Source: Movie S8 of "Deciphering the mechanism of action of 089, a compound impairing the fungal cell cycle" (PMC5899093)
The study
The authors investigate how a new small molecule, 089, acts on fungi, using genetic and expression profiling in the yeast Saccharomyces cerevisiae and tests on pathogenic fungi, including the mould Aspergillus fumigatus.

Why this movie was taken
It is one of four independent replicates (S5-S8) of the solvent control, to be compared with movies of 089-treated cells (S1-S4). A. fumigatus strain A1160 expresses GFP-labelled histone 1 (H1-sGFP), so nuclei are green; the grey image is presumably transmitted light showing cell outlines. Conidia (spores) were grown in Sabouraud medium for 6 h at 37 °C to allow germination, then given DMSO without drug and imaged. Single panel, 10 frames. Timing is uncertain: the supplement and methods say one image per hour over 6 h, while the main text says every 10 min, starting 90 min after treatment. No clock or scale bar is visible in the frames examined.

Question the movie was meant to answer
Under control conditions, what happens over time to the shape and size of the fungal cells and to the number and position of their nuclei?

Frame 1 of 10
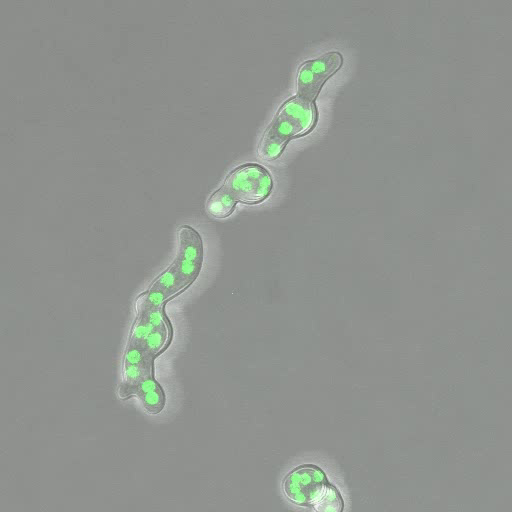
These are *Aspergillus fumigatus* conidia turning into germlings, each at a different stage. In this species a conidium typically starts with a single nucleus, takes up water and swells evenly, then fixes an axis of polarity and directs secretory vesicles to one site, where new membrane and wall extend as a germ tube. Mitosis proceeds without immediate cell division, so the nuclei share one cytoplasm and spread along the tube, probably by microtubule-based transport, until septa partition it. H1-sGFP binds chromatin, so it reports nuclear number, position and condensation. This DMSO control shows how tip growth and nuclear division normally run together, the baseline for judging 089.

All four germlings are already polarized and multinucleate, so several rounds of mitosis have probably preceded this frame. The least extended ones keep roughly half a dozen nuclei crowded in the swollen spore body, with one or two in a short germ tube. Another has pushed tubes from opposite sides of its spore. The longest holds about eleven nuclei spaced along its length, with a nucleus-free apex at one end, as expected where secretion drives extension, and a small side bulge that may be a new branch. Most nuclei look rounded, consistent with interphase; no division figure is clear. Overlap makes counts in the spore bodies approximate.

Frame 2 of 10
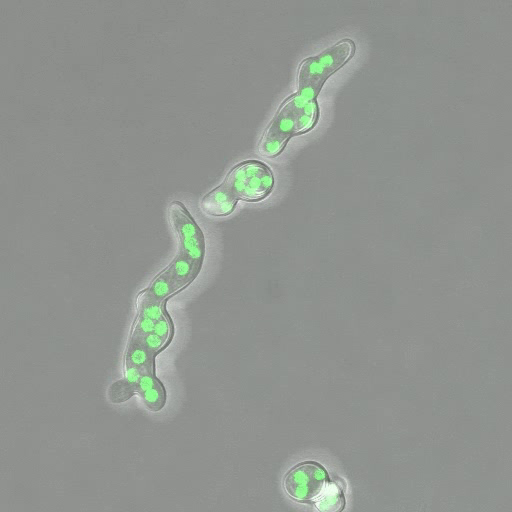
Growth is now concentrated at a few apices, and nuclei advance behind them. In the longest germling, one apex extends by roughly its own tube's width and narrows, while the opposite end barely moves. Its leading nuclei shift forward by a similar distance, so the nucleus-free apex persists. This fits microtubule- and dynein-based transport keeping nuclei in step with the tip, though cytoplasmic flow could contribute. The side bulge noted earlier has swollen into a rounded outgrowth, supporting a new branch; it has no visible nucleus yet, so outgrowth precedes nuclear entry here.

The lowest germling appears to start a second outgrowth as well: a faint, out-of-focus rim now shows beside its existing lobe, near the spore neck. The two-tubed germling favours one tube, and a nucleus from its spore body now sits at that tube's neck. About 13 nuclei are resolvable in the longest germling versus 11 before; mitosis or separation of overlapping nuclei could explain this, as no division is caught. Such modest extension probably fits ten-minute better than hourly sampling.

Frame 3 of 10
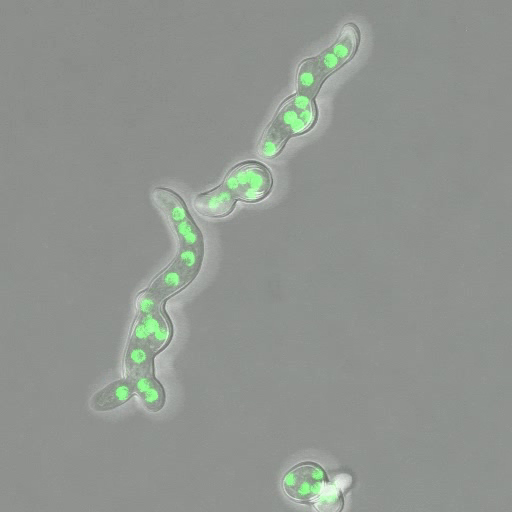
The longest germling now populates its new branch. The lateral outgrowth has lengthened into a tapered tube and holds one nucleus, while the nucleus previously beside its neck is gone from that spot. It most likely moved in, so the branch gains a nucleus by migration rather than by local mitosis. The neighbouring blunt apex stays put with its two nuclei, suggesting that secretion there has shifted to the branch.

At the opposite, leading apex, the tube extends and curves, and the nuclei behind follow at similar spacing. In the two-tubed germling, the favoured tube elongates as three nuclei advance along it, whereas the other tip barely grows and keeps its terminal nucleus. The lowest germling's second outgrowth now protrudes as a short tube out of the focal plane, beside its blunt lobe. Its spore body shows about four separate nuclei, fewer than at the start, so some may have moved into the outgrowths.

Counts hold at about 13 and 8 in the two longer germlings, so redistribution explains this interval without mitosis. In the short germling, nuclei regroup toward the neck as the tube lengthens; the tube's own nuclei look stretched and blurred, perhaps from movement, focus or division.

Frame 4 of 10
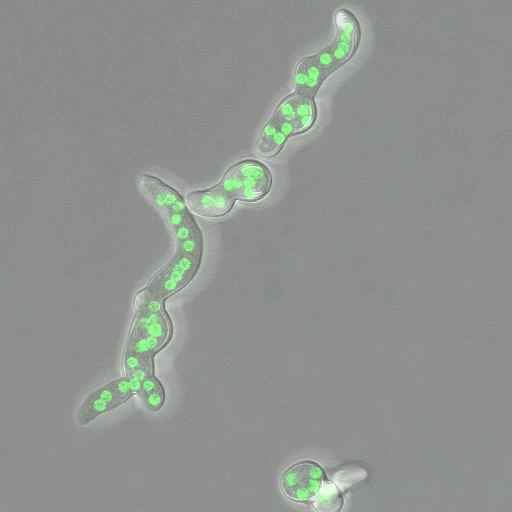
A nearly synchronous round of mitosis has run through the two longer germlings. Visible nuclei rise from about 13 to 24 in the longest one and from 8 to roughly 14 in the two-tubed one, where overlap in the spore body probably hides some. The nuclei are also smaller, as expected of new daughters. Doubling is almost exact locally: five nuclei in the longest germling's leading tube become ten, and four around its branch point become eight. Division in place therefore explains the rise better than migration.

Such coordination fits a mitotic signal, probably CDK1–cyclin B, spreading through shared cytoplasm. The lowest germling's spore body keeps about four nuclei, so the timing appears to be set within each germling. The short germling is too crowded to judge.

Tip growth continues across the division: the leading apex, the branch and the lowest germling's tube all lengthen. No spindle stage is caught, so mitosis fell between frames.

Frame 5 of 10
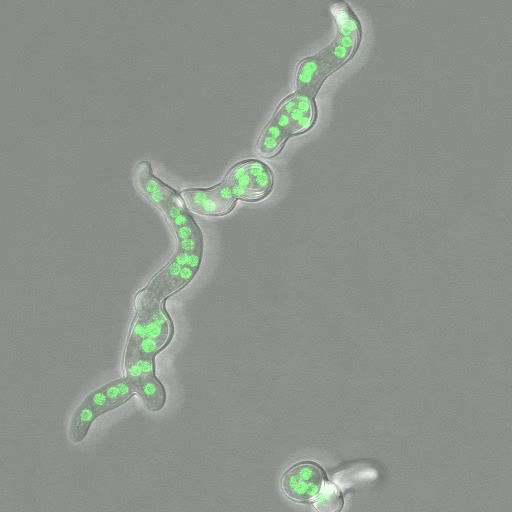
The germlings are now redistributing the daughters of the last mitosis, with no sign of another round. The longest germling's leading tube still holds ten nuclei, but they have spread forward as its apex extends, with the front pair moving up behind the tip. A nucleus-free stretch has opened behind them, because the nucleus at the spore-body neck has apparently dropped back into the body. Movement in opposite directions argues against simple bulk flow toward the tip and favours motor-driven positioning. A septum might later form in such a gap, but none is visible.

The elongating branch goes from three nuclei to four, while its stalled neighbour drops from two to one. Nuclei therefore continue to favour the growing apex.

In the two-tubed germling, nuclei are sparser in the favoured tube and more resolvable in the spore body, through overlap or backward movement. The short germling's tip, already touching the longest one's wall in the previous frame, now shows a bright refractile patch just across that wall. Its tube is probably starting to pass over or under its neighbour, and nothing indicates fusion.

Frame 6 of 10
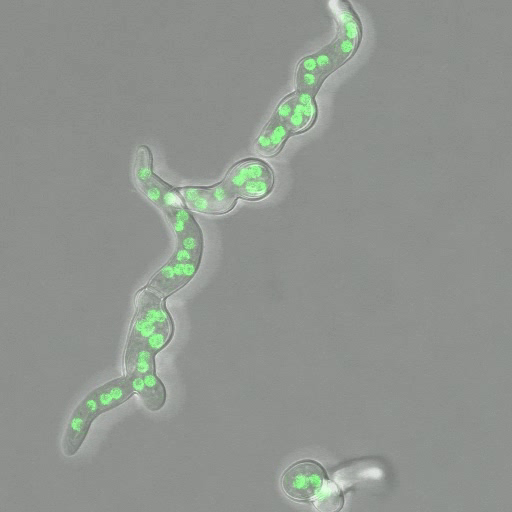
The longest germling is now dividing its shared cytoplasm. A thin cross-wall spans the neck between its spore body and leading tube, in the nucleus-free gap that had no visible septum one frame ago. Appearing two frames after nuclei doubled, it fits septation coupled to mitosis. In *Aspergillus*, septins, a formin and an actomyosin ring guide inward wall growth, usually leaving a central pore, so the compartments may still exchange cytoplasm; neither ring nor pore is resolved here.

About ten nuclei lie on the apical side, so the septum sets up a multinucleate tip compartment rather than one-nucleus cells. That count assumes the bright nucleus at the crossing belongs to this tube. The leading apex still extends by roughly its width, with its front nuclei spreading out behind it. The branch also lengthens with four nuclei, so septation does not stop growth.

The short germling's outline now crosses the longer one's, indicating overlap rather than fusion. No new mitotic round is evident.

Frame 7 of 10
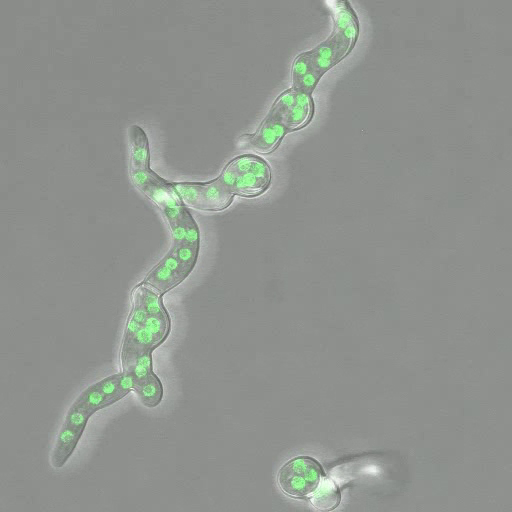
The two-tubed germling has opened a new site of polarized growth. A small, rounded outgrowth now protrudes from the side of its stalled tube, just behind the blunt tip, where the wall was smooth one frame ago. This repeats the longest germling's pattern: a slow apex is followed by a neighbouring new one, probably as Cdc42-type polarity machinery and secretion re-establish nearby. No nucleus is visible inside yet, and the three nuclei in that tube stay put.

In the longest germling, the two nuclei at the fork part ways: one reaches the growing branch's mouth, while the other enters the stalled stump. Growing apices are therefore favoured but not exclusive destinations. The septum persists, with about ten nuclei still on its apical side, now more evenly spaced as the tip extends. Even spacing suggests that nuclei are positioned relative to one another as well as to the tip. Counts hold, within overlap, so no new mitosis is evident.

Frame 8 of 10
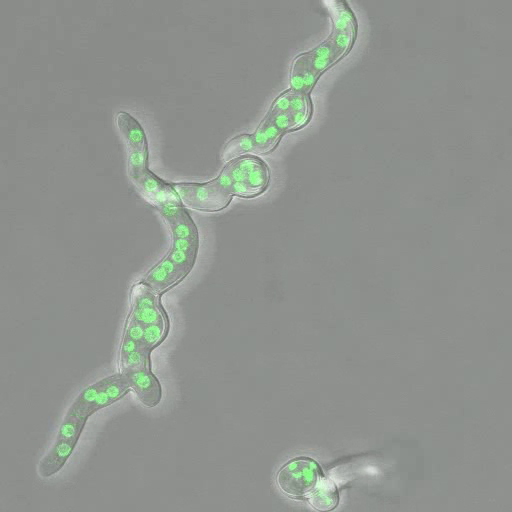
The lowest germling is probably now in mitosis, while the others remain in interphase. Its spore-body nuclei, about four rounded bodies one frame ago, have become several smaller, compact and irregular ones. That fits H1-labelled chromatin condensing or separating, though overlap prevents a count and no spindle geometry is clear. Coming several frames after the longer germlings divided, this strengthens the idea that each germling keeps its own mitotic clock.

In the two-tubed germling, the small outgrowth has rapidly widened into a rounded lobe, confirming a branch. One of the tube's three nuclei now sits in its mouth, so outgrowth again precedes nuclear entry, with no division needed.

The longest germling still holds about ten nuclei beyond its septum, and its front pair advances with the tip. The growing branch keeps five, counting the one formerly at its mouth, which has moved inside. The stalled stump's nucleus appears to have shifted back toward the fork, again showing that movement is not simply tipward.

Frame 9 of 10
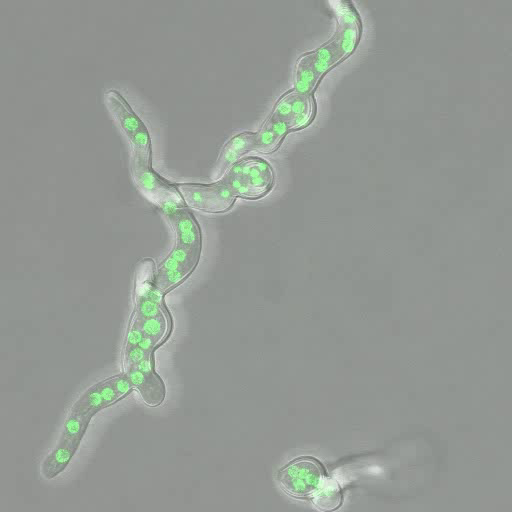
The longest germling shifts growth within its basal compartment. Its spore body has pushed out a branch beside the septum, on the basal side, where only a slight bulge showed before, while the older branch at the fork, still lengthening one frame ago, has nearly stopped. With the septum separating it from the leading tip, this compartment appears to establish its own new growth site, perhaps at the older branch's expense. No nucleus is clearly inside the new branch, which lies out of focus. The stalled stump has lost its nucleus to the fork, while the leading tip and its front pair advance.

The short germling is now probably in mitosis, with its nuclei caught condensed. Its rounded nuclei have become small, bright, compact bodies: about seven in the spore body and two in the tube. In other work, H1-GFP nuclei of this species also shrink during division [PMC7345704]. The tube's pair shrank without doubling, which favours condensed chromatin over finished daughters, although overlap leaves the spore-body count uncertain.

In the lowest germling, about six rounder nuclei replace the irregular bodies, consistent with mitotic exit, and its spore wall begins to bulge opposite the existing outgrowths. The two longer germlings stay in interphase. In the two-tubed one, the new lobe lengthens and now holds two nuclei, probably by migration from the tube behind.

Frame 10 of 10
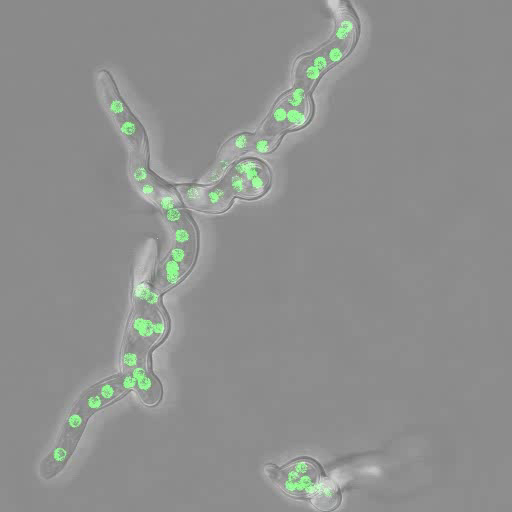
The short germling is probably leaving mitosis: its small, compact nuclei have become larger, as expected when H1-labelled chromatin decondenses. The patchy texture is weaker evidence, because nuclei in the other germlings also look more speckled in this frame. Only two or three nuclei are resolvable in its tube, so doubling is not confirmed; the earlier compact bodies may already have been daughters.

The lowest germling, after its own probable division, turns the bulge in its spore wall into a small germ tube, opposite its blunt lobe and its out-of-focus tube.

In the longest germling, the leading apex extends by more than a tube's width and its front pair advances. About ten nuclei remain beyond the septum, so that compartment shows no second division. The new branch beside the septum elongates about as fast, still without a clear nucleus inside. The older branch remains nearly stalled, and a nucleus re-enters the stump's mouth. This supports a shift of growth between tips within the basal compartment.

The two-tubed germling's lobe is now a tube, with faint, out-of-focus nuclear signal moving toward its tip. Control cells thus sustain polarized growth, branching and nuclear spreading to the end.

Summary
Germlings of *A. fumigatus* grow by adding membrane and wall at a few apices while nuclei divide and spread through shared cytoplasm. All four were already polarized and multinucleate in frame 1. Between frames 3 and 4, nuclei nearly doubled in the two longer germlings (about 13 to 24 and 8 to 14), with no spindle stage caught. The daughters then spread along the tubes. By frame 6 a cross-wall had marked off about ten nuclei in the longest germling's leading tube. New branches arose near stalled or blunt tips (frames 1-3 in the longest and lowest germlings, 7-10 in the two-tubed one) and beside the septum (frames 9-10), while the longest germling's main apex kept extending. Its older branch nearly stopped after frame 8, as the branch beside the septum emerged. The two smaller germlings showed probable mitotic changes in frames 8-10; crowding could hide earlier ones in the short germling. Secretion, motors and CDK1 probably drive these events, but none is labelled. Exact times are unknown. Modest extension per frame, and six frames without a second doubling, fit ten-minute sampling better than hourly, since mitosis in this species is cited as recurring about every 45 min [PMC7345704].

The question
Under DMSO, the germlings lengthen as tubes that narrow somewhat, add branches and, in one germling, visibly septate, while the spore bodies hardly enlarge (compare frames 1, 6 and 10). Nuclear number rises mainly in one burst (frames 3-4). The longest germling's leading tube then keeps about ten nuclei to frame 10, increasingly spread out, with the front pair following behind a nucleus-free apex. Shape and nuclear position are therefore answered clearly. Number is answered only partly, because nuclei overlap in spore bodies, the two-tubed germling's main tip leaves the view, the lowest germling's second tube grows out of focus, and only four germlings are present. Rates cannot be given without a clock or scale. For contrast, germlings in one treated replicate (S1) barely lengthen over ten frames and show patchy signal instead of discrete nuclei; the drug's effect requires all of S1-S4.

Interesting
1. Mitosis looks coordinated within a germling but not across the field (frames 3-4 versus 8-10). Each shared cytoplasm may carry its own cell-cycle signal, although the two longer germlings divided in the same interval, perhaps by chance or because they are at a similar stage. I am fairly confident for the longer pair and less so for the small ones. Faster z-stacks with a tubulin marker would test this, and following the next mitosis on both sides of the septum would show whether it blocks the signal.

2. New branches form beside stalled tips, and in one case beside a new septum on its basal side, just as the older branch in that compartment stops (frames 8-10). Tips may compete for polarity factors, with septation freeing the basal compartment to set up its own. The positions and the coincidence are clear, the cause is a guess. Labelled Cdc42 or Spitzenkörper, and blocked septation, would test it.

3. Branches emerge before nuclei enter, and some nuclei move backward (frames 5, 8 and 9). Motor-driven positioning is likely, though local flow remains possible. Dynein mutants, brief microtubule depolymerization and tracer particles could separate the two.

